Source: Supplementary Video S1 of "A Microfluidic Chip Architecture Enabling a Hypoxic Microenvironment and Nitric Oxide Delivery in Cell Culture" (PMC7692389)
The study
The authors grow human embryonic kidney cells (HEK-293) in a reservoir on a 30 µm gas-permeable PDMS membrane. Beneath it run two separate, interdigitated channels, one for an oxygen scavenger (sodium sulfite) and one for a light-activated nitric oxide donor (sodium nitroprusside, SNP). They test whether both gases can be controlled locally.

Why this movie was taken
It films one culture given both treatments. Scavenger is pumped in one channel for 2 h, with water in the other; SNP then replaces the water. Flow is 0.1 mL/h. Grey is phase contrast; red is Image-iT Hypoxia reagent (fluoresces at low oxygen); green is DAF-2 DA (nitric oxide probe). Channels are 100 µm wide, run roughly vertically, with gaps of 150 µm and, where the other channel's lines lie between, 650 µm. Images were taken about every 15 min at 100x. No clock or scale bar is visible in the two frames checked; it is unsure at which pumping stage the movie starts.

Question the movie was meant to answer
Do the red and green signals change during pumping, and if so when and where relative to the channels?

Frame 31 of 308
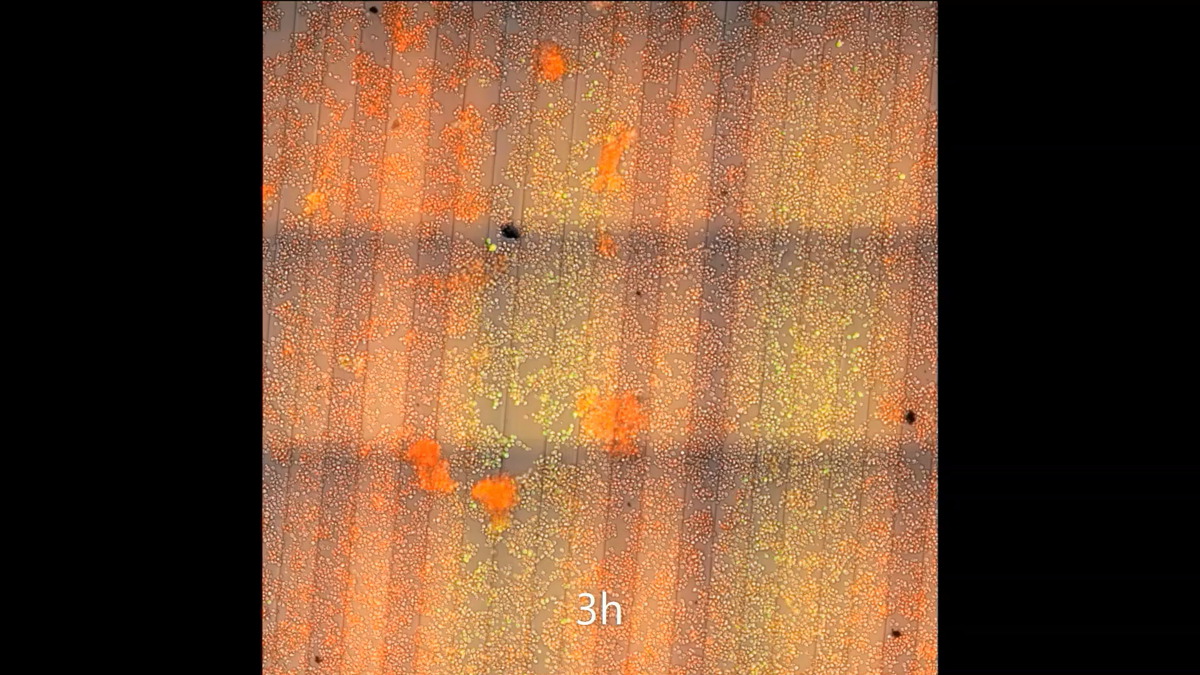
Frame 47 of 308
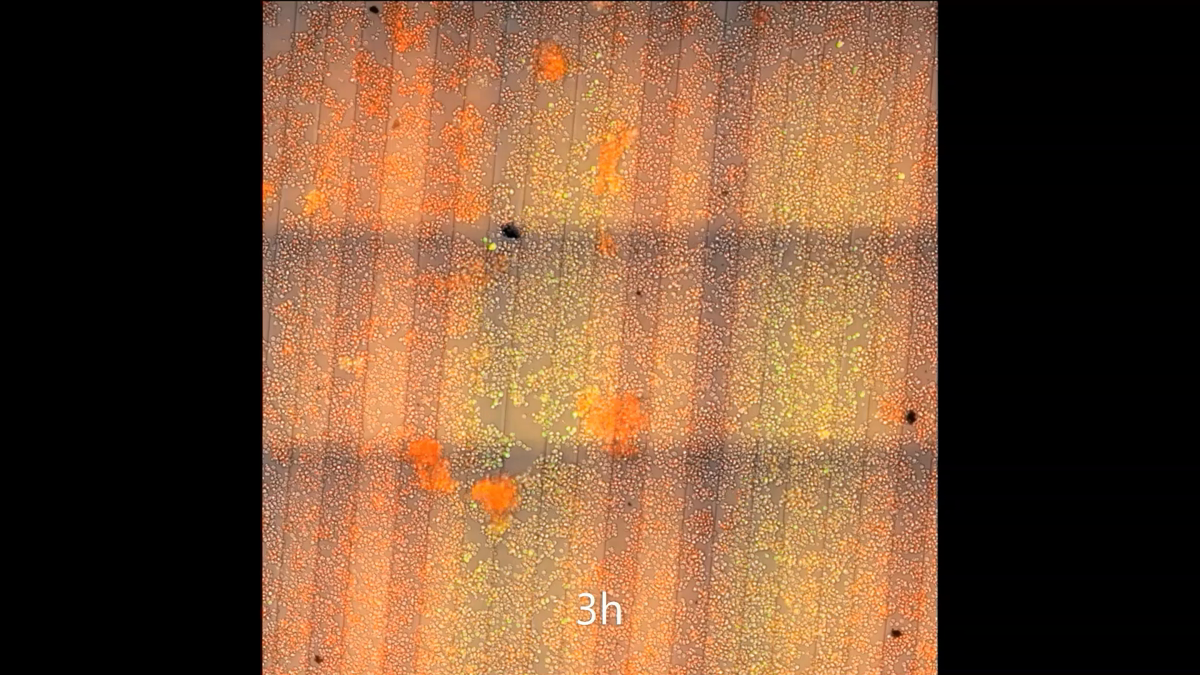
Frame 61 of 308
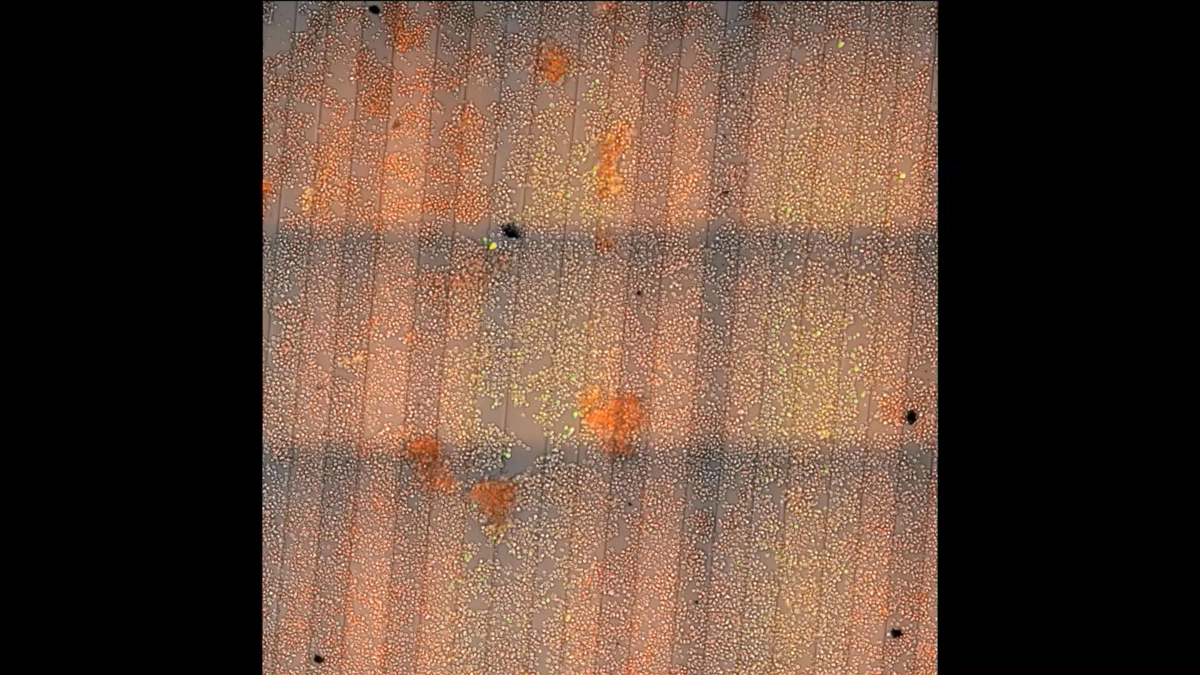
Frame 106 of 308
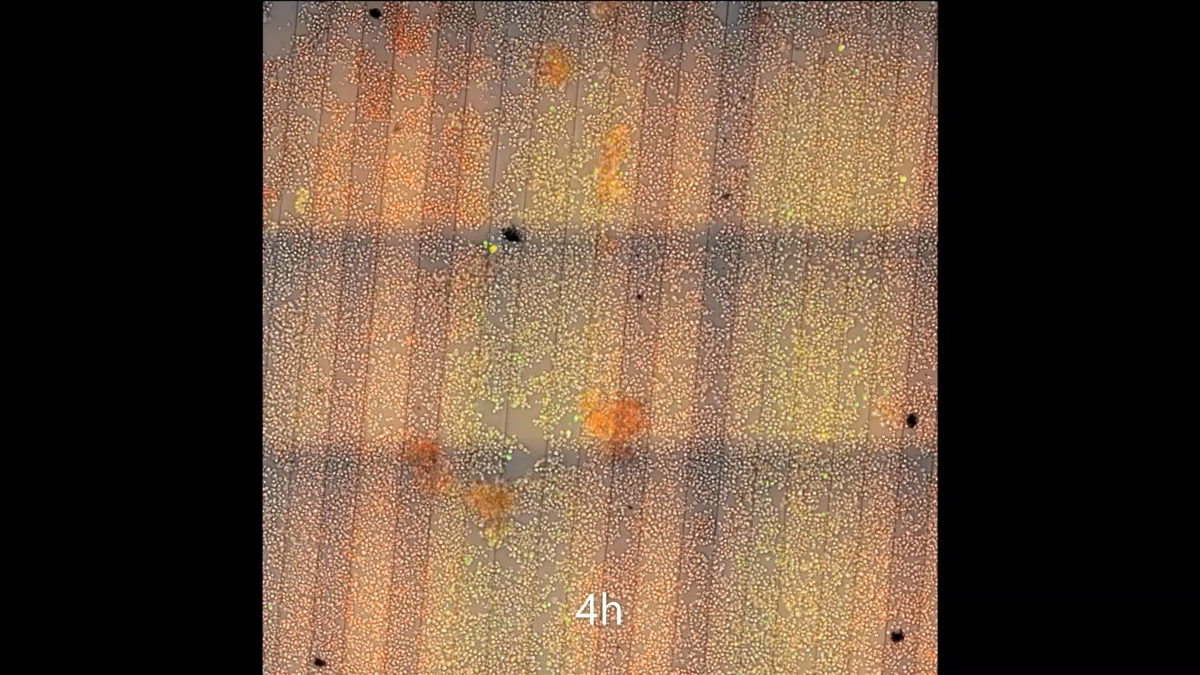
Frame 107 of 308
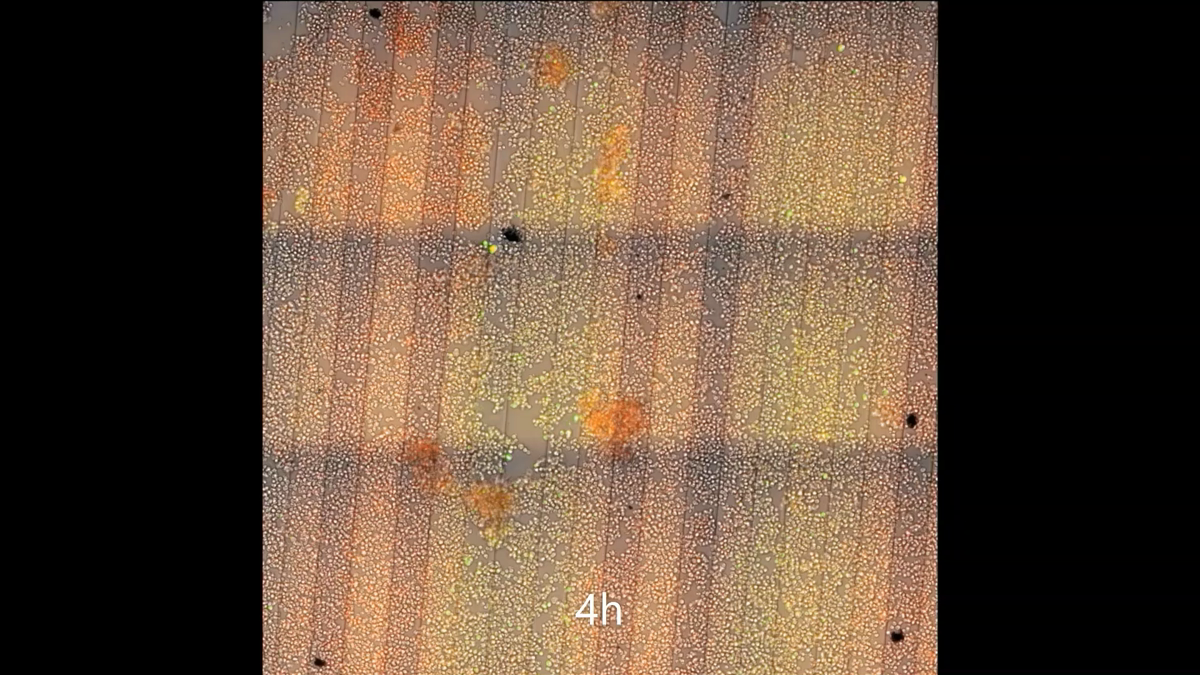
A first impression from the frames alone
One aggregate divides into a DAF-2-rich half and a hypoxia-weighted half that meet near a channel wall. Seen: at frame 31 only a small lobe on the strip side is DAF-2-weighted. That territory looks larger by frames 158-184, and by frames 202-307 about half the aggregate is DAF-2-rich while the half over the dark band keeps its hypoxia tint. The border lies near the wall line. Inference: NO may have reached the strip side while the other half stayed oxygen-poor, so one aggregate would report two gas environments about a cell-clump width apart. The contrast grows while the wall stays fixed, so a constant optical effect of the wall cannot explain all of it. Two touching aggregates with different dye loading remain possible.

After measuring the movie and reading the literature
Two-tone clump shares its neighbours' colour step
A clump of cells that seems to split into a nitric-oxide half and a low-oxygen half shows about the same colour step, at the same channel wall, as the thin cell layer beside it, from the first picture it appears in, so nothing special to the clump is shown.

The controls that would settle the cause, such as water in both channels, are not available. What follows concerns one clump in one display-scaled movie.

The first reader saw a clump of HEK-293 cells turn yellow towards the nitric oxide strip while its other half stayed orange, and proposed two gas environments in one clump. The two-tone look is there. Green relative to red is lower right of a channel wall in 19 of 19 pictures, and the border stays within 6 pixels of that wall in all 19.

Its development is not supported. The right/left ratio is 0.80 in the first picture with this clump and 0.78 at frame 218, though it deepens to about 0.70 at the end. Early on it is hidden by saturated red. Afterwards red falls and green gains over the whole field, as in the paper's Figure 6. Nor is the right half richer in hypoxia dye: it is dimmer in red as well in the 17 pictures from frame 68.

The cell layer above and below has about the same step at the same wall. Clump divided by pooled neighbours includes 1 in 12 of 19 pictures, and in the other 7 the clump step is the weaker one. None shows an extra split, and there is no trend. An artificial 5% change shifts the measure by about 5%, but other clumps crossing walls scatter from 0.87 to 1.14, so small effects in one clump mean little.

Several results cut the other way. Against the layer above alone, 3 of 19 pictures show an extra split of 4-12%. Subtracting the neighbours instead of dividing leaves lower green/red on the right in 18 of 19 pictures (above) and 19 of 19 (below). Bare membrane shows no step until about frame 128, while cells already do, so a constant optical veil is not enough. The paper's oxygen foil shows that gas can follow the channels.

The narrow conclusion is that the clump shows the pattern of its surroundings and that display effects make it seem to split over time. Channel-locked dimming exists before this clump arrives, and a culture-wide gas gradient is the paper's own result; both probably contribute. Which one dominates, and whether dye uptake by PDMS (other dyes) plays a part, is untested. A clump-specific split is unlikely but not excluded.

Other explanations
1. Clump-specific two-gas reading (first reader). For: greener on the donor side; subtractive result above; the late deepening; and Figure 9b, where low oxygen follows the channels, so gas patterns at this scale are possible. Against: 0 of 19 pictures show an extra split relative to pooled neighbours; the step exists at first sight; the right half is not redder. About 8%.
2. Culture-wide gas gradient that the clump merely shares. For: cells carry the step before bare membrane does; the paper reports the gradient. Against: red is lower, not higher, over the presumed scavenger channel, and the border is sharp. About 60% contributes; not separable here.
3. Optical or background pattern locked to the channel. For: at frames 8 and 23 red is dimmer over 7 of 7 channels than beside them (0.61-0.91) and green over 6 of 7; SNP-only Figure 7c has sharp dark pairs (by eye). Against: bare membrane has no ratio step early. About 60% contributes; cannot act alone as one fixed factor. Dye uptake by PDMS is untested.
4. Two touching clumps. For: an upper-left lobe looks separate at frame 31. Against: the main border follows the wall. About 8%; cannot tell for the lobe.
5. Display effects alone. Saturation and drift explain the apparent growth, not the step. Rejected as the whole cause.

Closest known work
Nearest, opened: PMC7692389 (source). Same: green and red vary with distance from donor and scavenger channels across the culture. Different: no statement on single clumps. What is left as new: nothing shown; only the untested possibility of a split specific to one clump.
Opened: PMC7961674. PDMS takes up small hydrophobic dyes (Nile red) and glows at microchannels; a possible cause only, with other dyes.
Opened (passages): PMC6883080. Tumour spheroids under controlled oxygen; edge-to-centre drug signal partly ascribed to optical scattering; radial, not left-right.
Not opened (abstracts from searches): PMC6301786, PMC9587069, PMC7761305. Searches at checks returned no clump split between oxygen and NO environments.

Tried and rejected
Frame 121 as a phase-free picture: colour glitch.
Fixed g/r threshold as NO territory: follows field-wide drift.
Frames 1-30 as baseline for this clump: it is absent. A different clump on the same wall at frames 8 and 23 reads 0.94 against 0.92 and 0.89 for its neighbours.
Bare membrane as proof of a constant veil: rejected, no early step. My first draft overstated this.
"All other clumps track the field": rejected. Of 5 others, 4 keep their ratio to the field within about 10%; the one partly over another dark channel falls from 0.97 to 0.70, and this clump's right half from 1.03 to 0.77.
Layer below at frame 307: signal at the floor, unusable.

